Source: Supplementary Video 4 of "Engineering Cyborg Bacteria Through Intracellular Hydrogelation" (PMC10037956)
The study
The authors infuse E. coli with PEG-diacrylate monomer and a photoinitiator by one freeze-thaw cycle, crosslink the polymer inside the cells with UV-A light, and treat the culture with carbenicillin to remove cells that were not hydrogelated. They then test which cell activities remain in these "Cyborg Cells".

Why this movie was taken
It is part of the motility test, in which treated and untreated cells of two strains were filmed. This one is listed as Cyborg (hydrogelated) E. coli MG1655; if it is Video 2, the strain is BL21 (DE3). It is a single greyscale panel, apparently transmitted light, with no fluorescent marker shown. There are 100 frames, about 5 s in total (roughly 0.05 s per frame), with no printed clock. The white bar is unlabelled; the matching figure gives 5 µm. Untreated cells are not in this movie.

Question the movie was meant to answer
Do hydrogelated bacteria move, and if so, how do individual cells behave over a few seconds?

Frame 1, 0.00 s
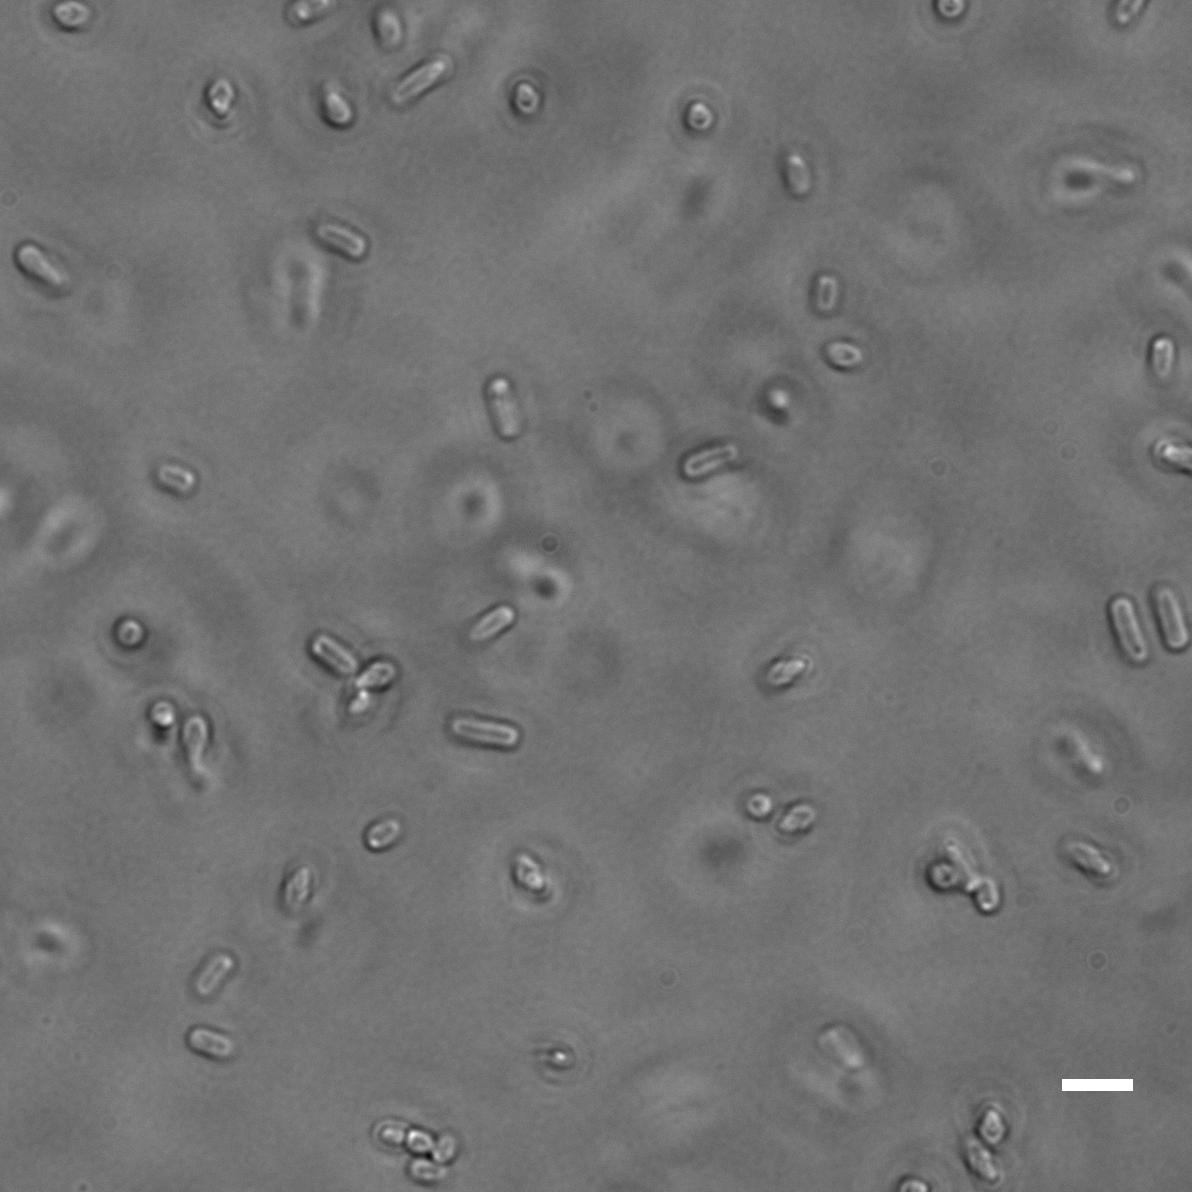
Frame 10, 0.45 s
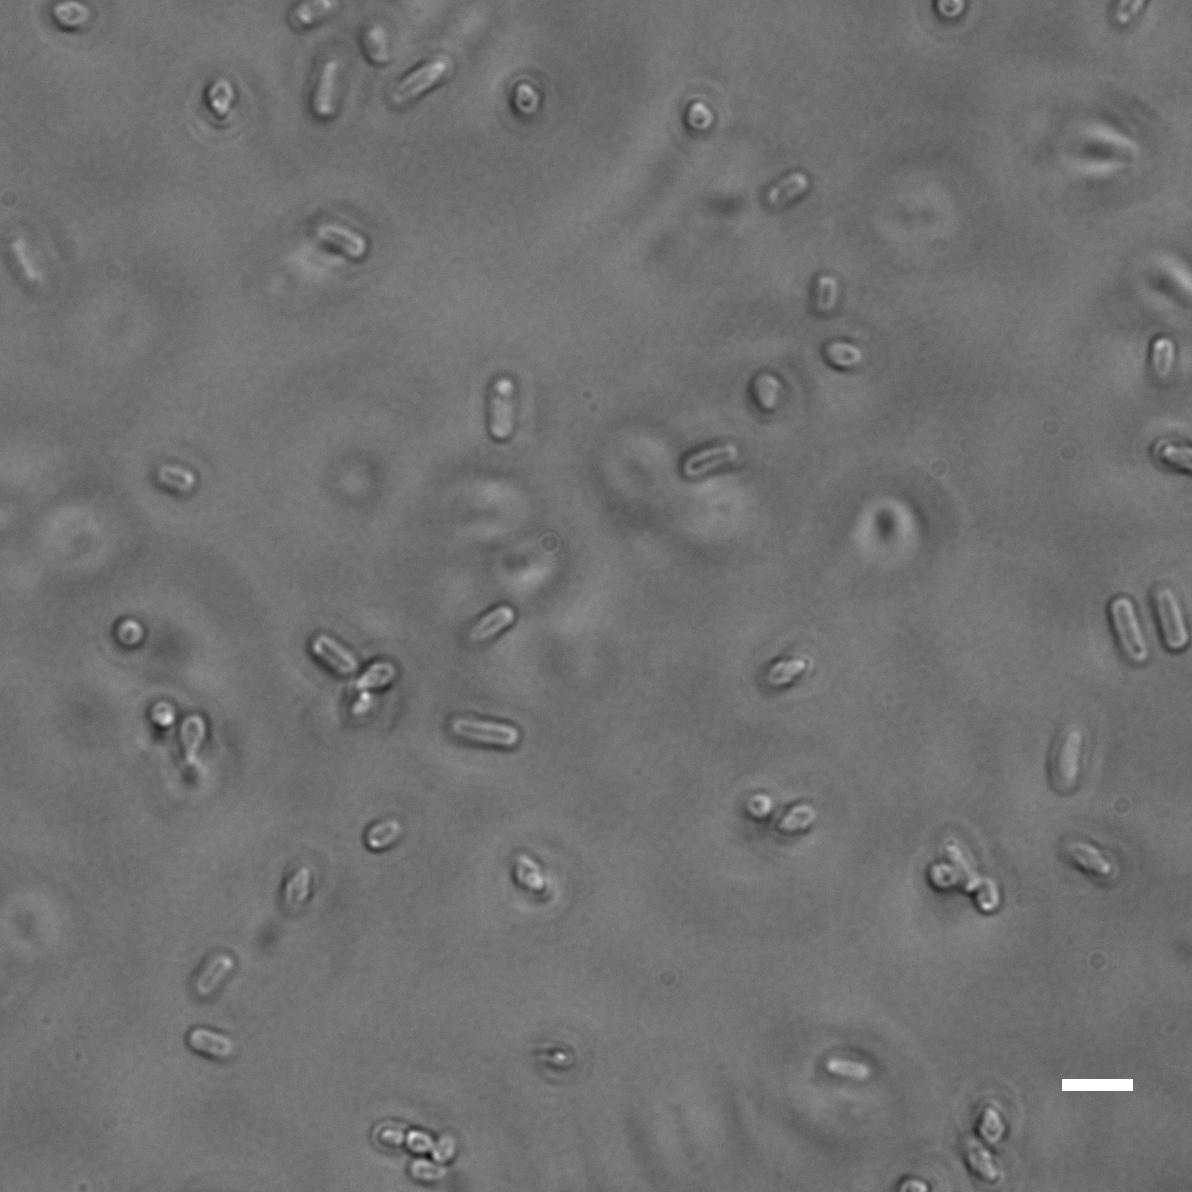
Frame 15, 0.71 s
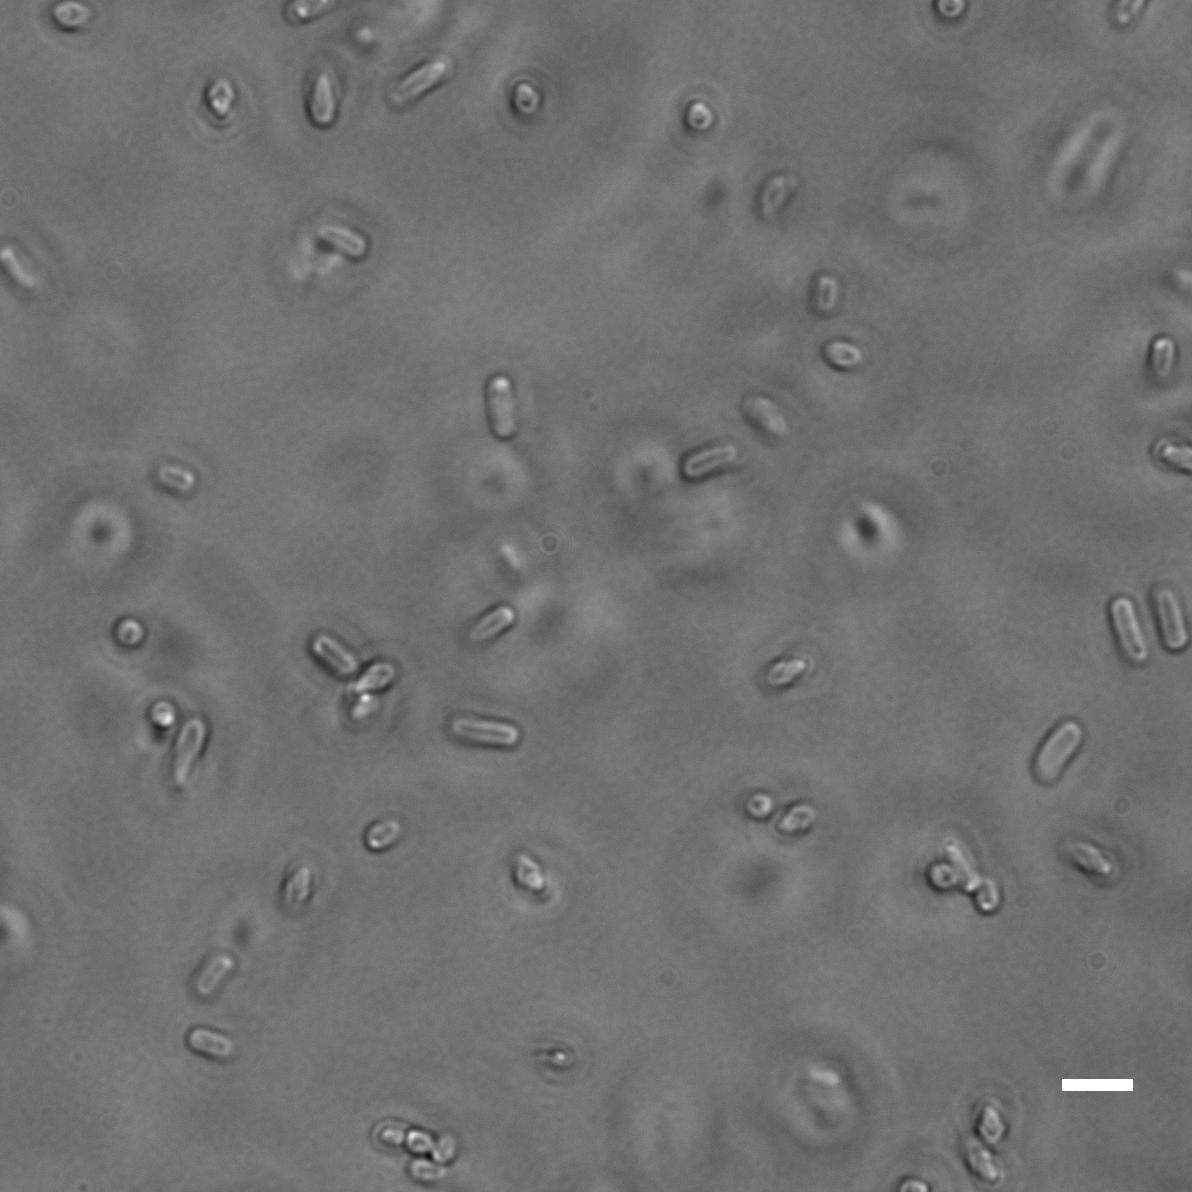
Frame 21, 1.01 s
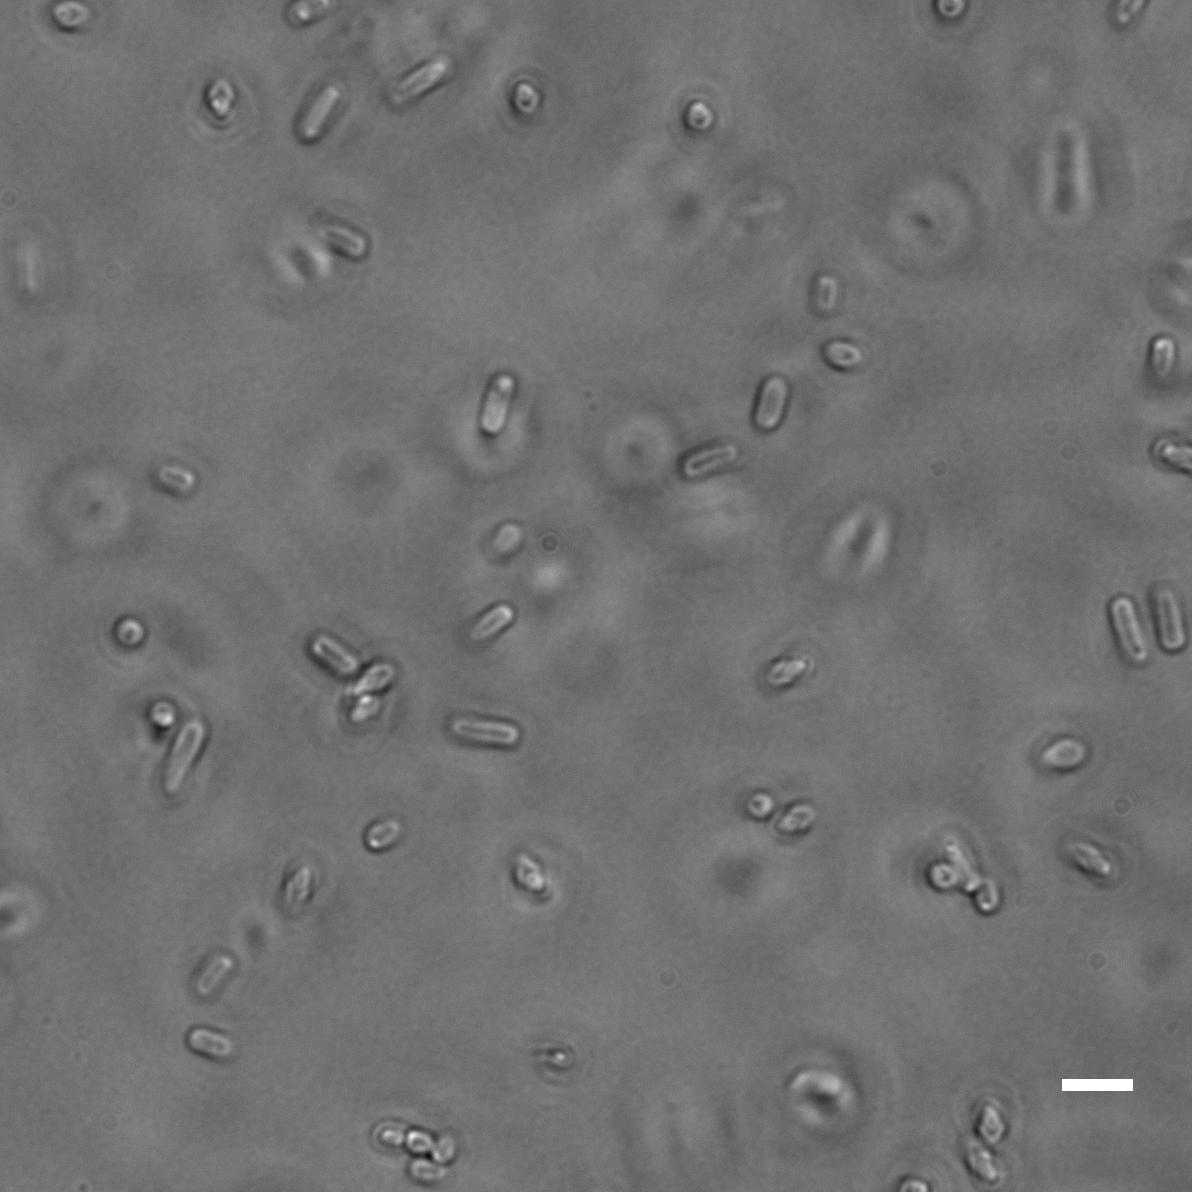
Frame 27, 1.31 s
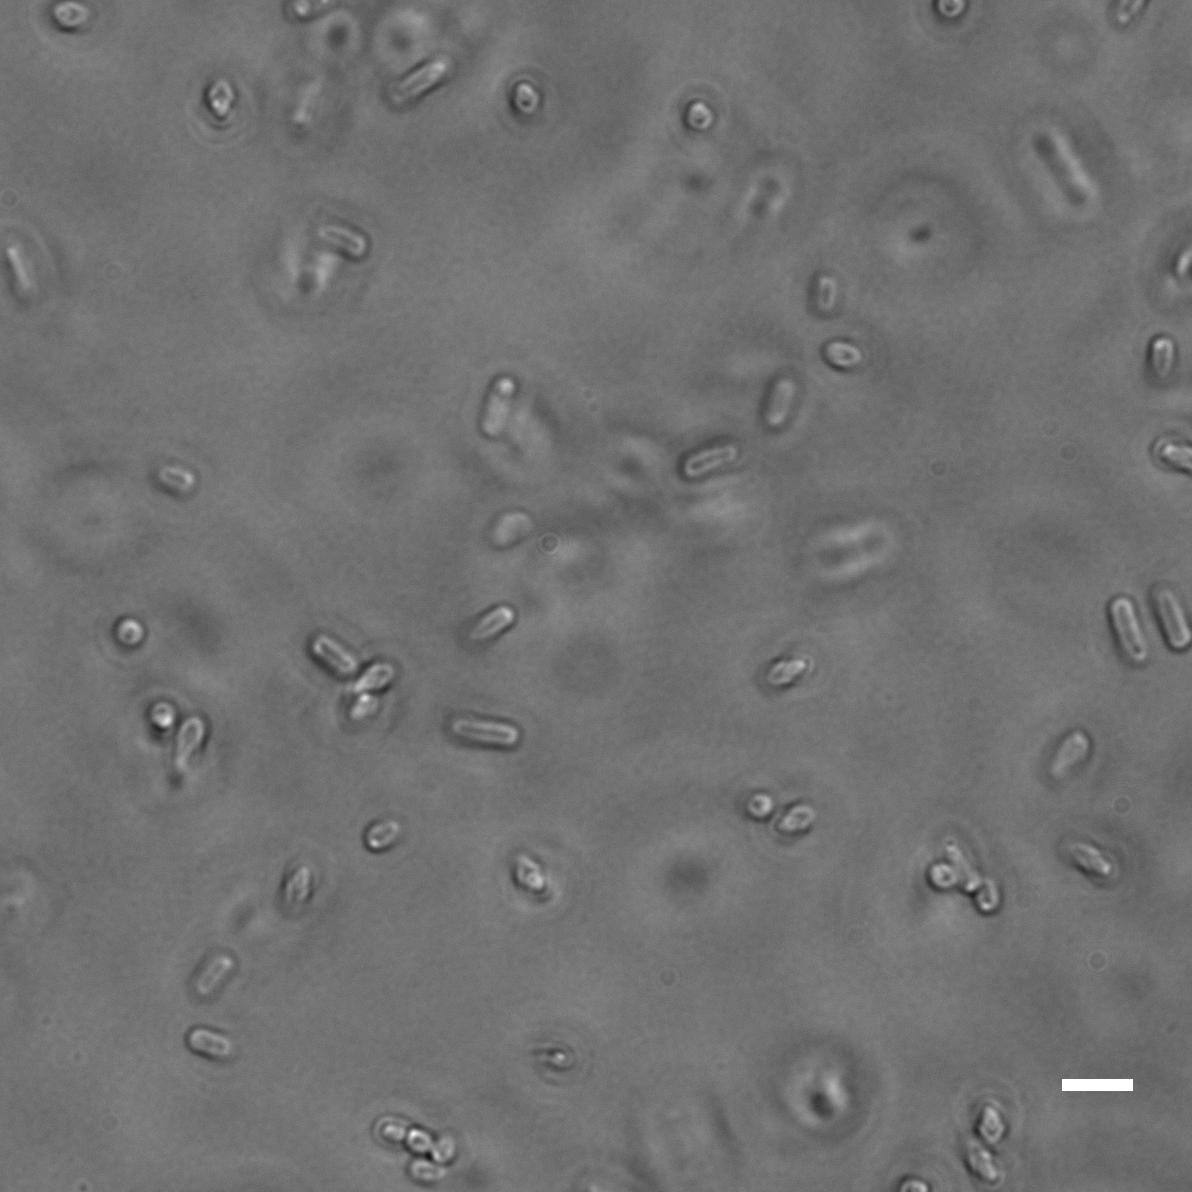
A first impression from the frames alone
The equal twelvefold excess in turning and drifting could come from a wrong length scale, not only from sped-up playback. My notes read the matched excess in rotation and translation of the long rod as sped-up playback. Standard Brownian theory leaves a second explanation. If true lengths are s times the assumed lengths, predicted rotational diffusion changes as 1/s^3. For translation, observed mean-square displacement changes as s^2 and predicted diffusion as 1/s. Both excess ratios therefore scale as s^3, so one length error inflates them equally, just as a time error does. A factor of twelve needs s of about 0.44, meaning a bar near 2 µm instead of 5 µm. The 5 µm value comes from the figure, since the bar in the movie is unlabelled. This matters for motility. If the timing is real and the bar is shorter, a 10 to 30 µm/s swimmer would move about 0.5 to 1.5 µm per frame and should be traceable, so the lack of runs would be stronger evidence against swimming. If playback is sped up, fast swimmers could be missed. The choice between the two is inference.

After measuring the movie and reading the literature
Motility-movie scale bar may be too long
Two loose bacteria tracked in these movies, one treated and one untreated, jiggle about seven to twenty times more than their stated size and timing allow, and an overlong scale bar could explain part of this, but the tests that would separate it from a wrong clock or active motion could not be run.

The tests that would settle this could not be run: raw-file metadata, and a killed or non-motile cell on the same microscope. The one attempt at a BL21 rod failed (9 of 100 frames). Cause is therefore inferred throughout.

The movie asks whether hydrogelated E. coli still move. The first reader noticed that a loose rod turns and drifts far more than heat should allow, and argued that an overlong scale bar would inflate both just as a wrong clock would.

The excess is real in 2 of 2 freely moving rods, out of 4 rods fitted. If the 71 px bar is 5 µm and frames are 50 ms apart, the Cyborg rod turns 12.5 times and drifts 7-8.5 times more than a 4.7 x 1.4 µm rod should; an untreated MG1655 rod gives 20, 12 and 10. Two surface-held rods give less, one of them no translation excess. The Cyborg rod's displacement grows roughly linearly with time, with no clear run.

The algebra is right, and diffusion alone cannot choose. Two other rulers give mixed answers. Cell size favours a shorter bar: adhered cells are about 1.4 µm wide by an estimated edge, against about 0.5 µm in the paper's TEM and FRAP panels. TEM shrinks cells, and these are other preparations. Optical sharpness, in two movies, rules against 2.2 µm: all six simulated settings lose detail that the movies still show. At 4.6-5 µm all six keep more detail than measured, which blur or compression could explain. At 3.08 µm the answer depends on the condenser and colour of light: with green light and a modest condenser it predicts too little detail, placing the bar between 3.08 and 4.6 µm.

Even a 3.08 µm bar leaves excesses of 1.6-2.9 and 2.4-4.7, with every interval above 1. A length error can therefore be a large part, but I cannot show that it is the whole. A slow clock remains close behind; the lab's 56 ms exposures and the lag-1 displacement argue weakly against it. Active jiggling is not excluded, and the untreated rod's turning rate rises with lag.

The reader's idea is thus partly supported: a length error is possible and perhaps the main cause (about 40%), but a bar near 2 µm is unlikely. The passages read give no pixel size, camera or frame interval. This is a calibration doubt, not new biology. I did not search exhaustively for swimmers, so nothing here shows that cells in these movies cannot swim.

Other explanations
1) Clock error as main cause (about 35%). For: it scales both modes alike, and there is no metadata. Against: the legend says about 5 s per 100 frames; the same lab reports 56 ms bright-field exposures on the same microscope model; translation MSD of rod A at lag 1 lies about 0.3-0.4 lag below the longer-lag line, as if exposure fills the interval (after the fact, and rotation of A does not show it). It leaves the large cell size unexplained. A mix of length and clock error is also possible.
2) Bar near 2 µm explaining everything (about 5%). For: A becomes 1.1, 0.6, 0.7, and W 1.7, 1.0, 0.9; cell size matches TEM. Against: in 6 of 6 simulated settings a 2.2 µm bar leaves at most 0.0005 of reference power at 0.146 cycles/px, below 0.0057 and 0.0025 measured in 2 of 2 movies. Nonlinear compression detail is an untested loophole.
3) Active flagellar jiggling (about 15%). For: residual excess at 3.08 µm, and W's Dr rises with lag. Against: near-linear MSD in A. No non-motile control was tracked, so it is not excluded.
4) Tracking noise or tilt as the sole cause (about 5%). Against: MSD keeps growing with lag, and the fit overlays follow rod A.

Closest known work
PMC10037956 (opened in part): the source; same cells and bar. What it lacks, in the parts read, is any diffusion or calibration test.
PMC11426140 (opened in part; nearest other paper): same lab, microscope model and objective. It reports Nissle cells of about 1 µm length and 56 ms bright-field exposure; no motion analysis in the passages read.
PMC8076158 and PMC9069135 (search listings only, not opened): bright-field roto-translational diffusion of colloids, and Brownian motion of suspended non-motile cells.
What is left as new is only a calibration doubt about these movies. The scaling itself follows from standard rod diffusion theory.

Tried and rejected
Threshold-and-moment trackers picked up background or merged objects; their D values were dropped for the template fit. The BL21 rod could not be fitted. The cross-movie coherence in a check used one patch and is not relied on; the compression-grid control replaces it. Camera searches found nothing. Withdrawn from my first draft: that 2.7-3.1 µm bars bracket the sharpness data. That holds only with blue light or a wide condenser.

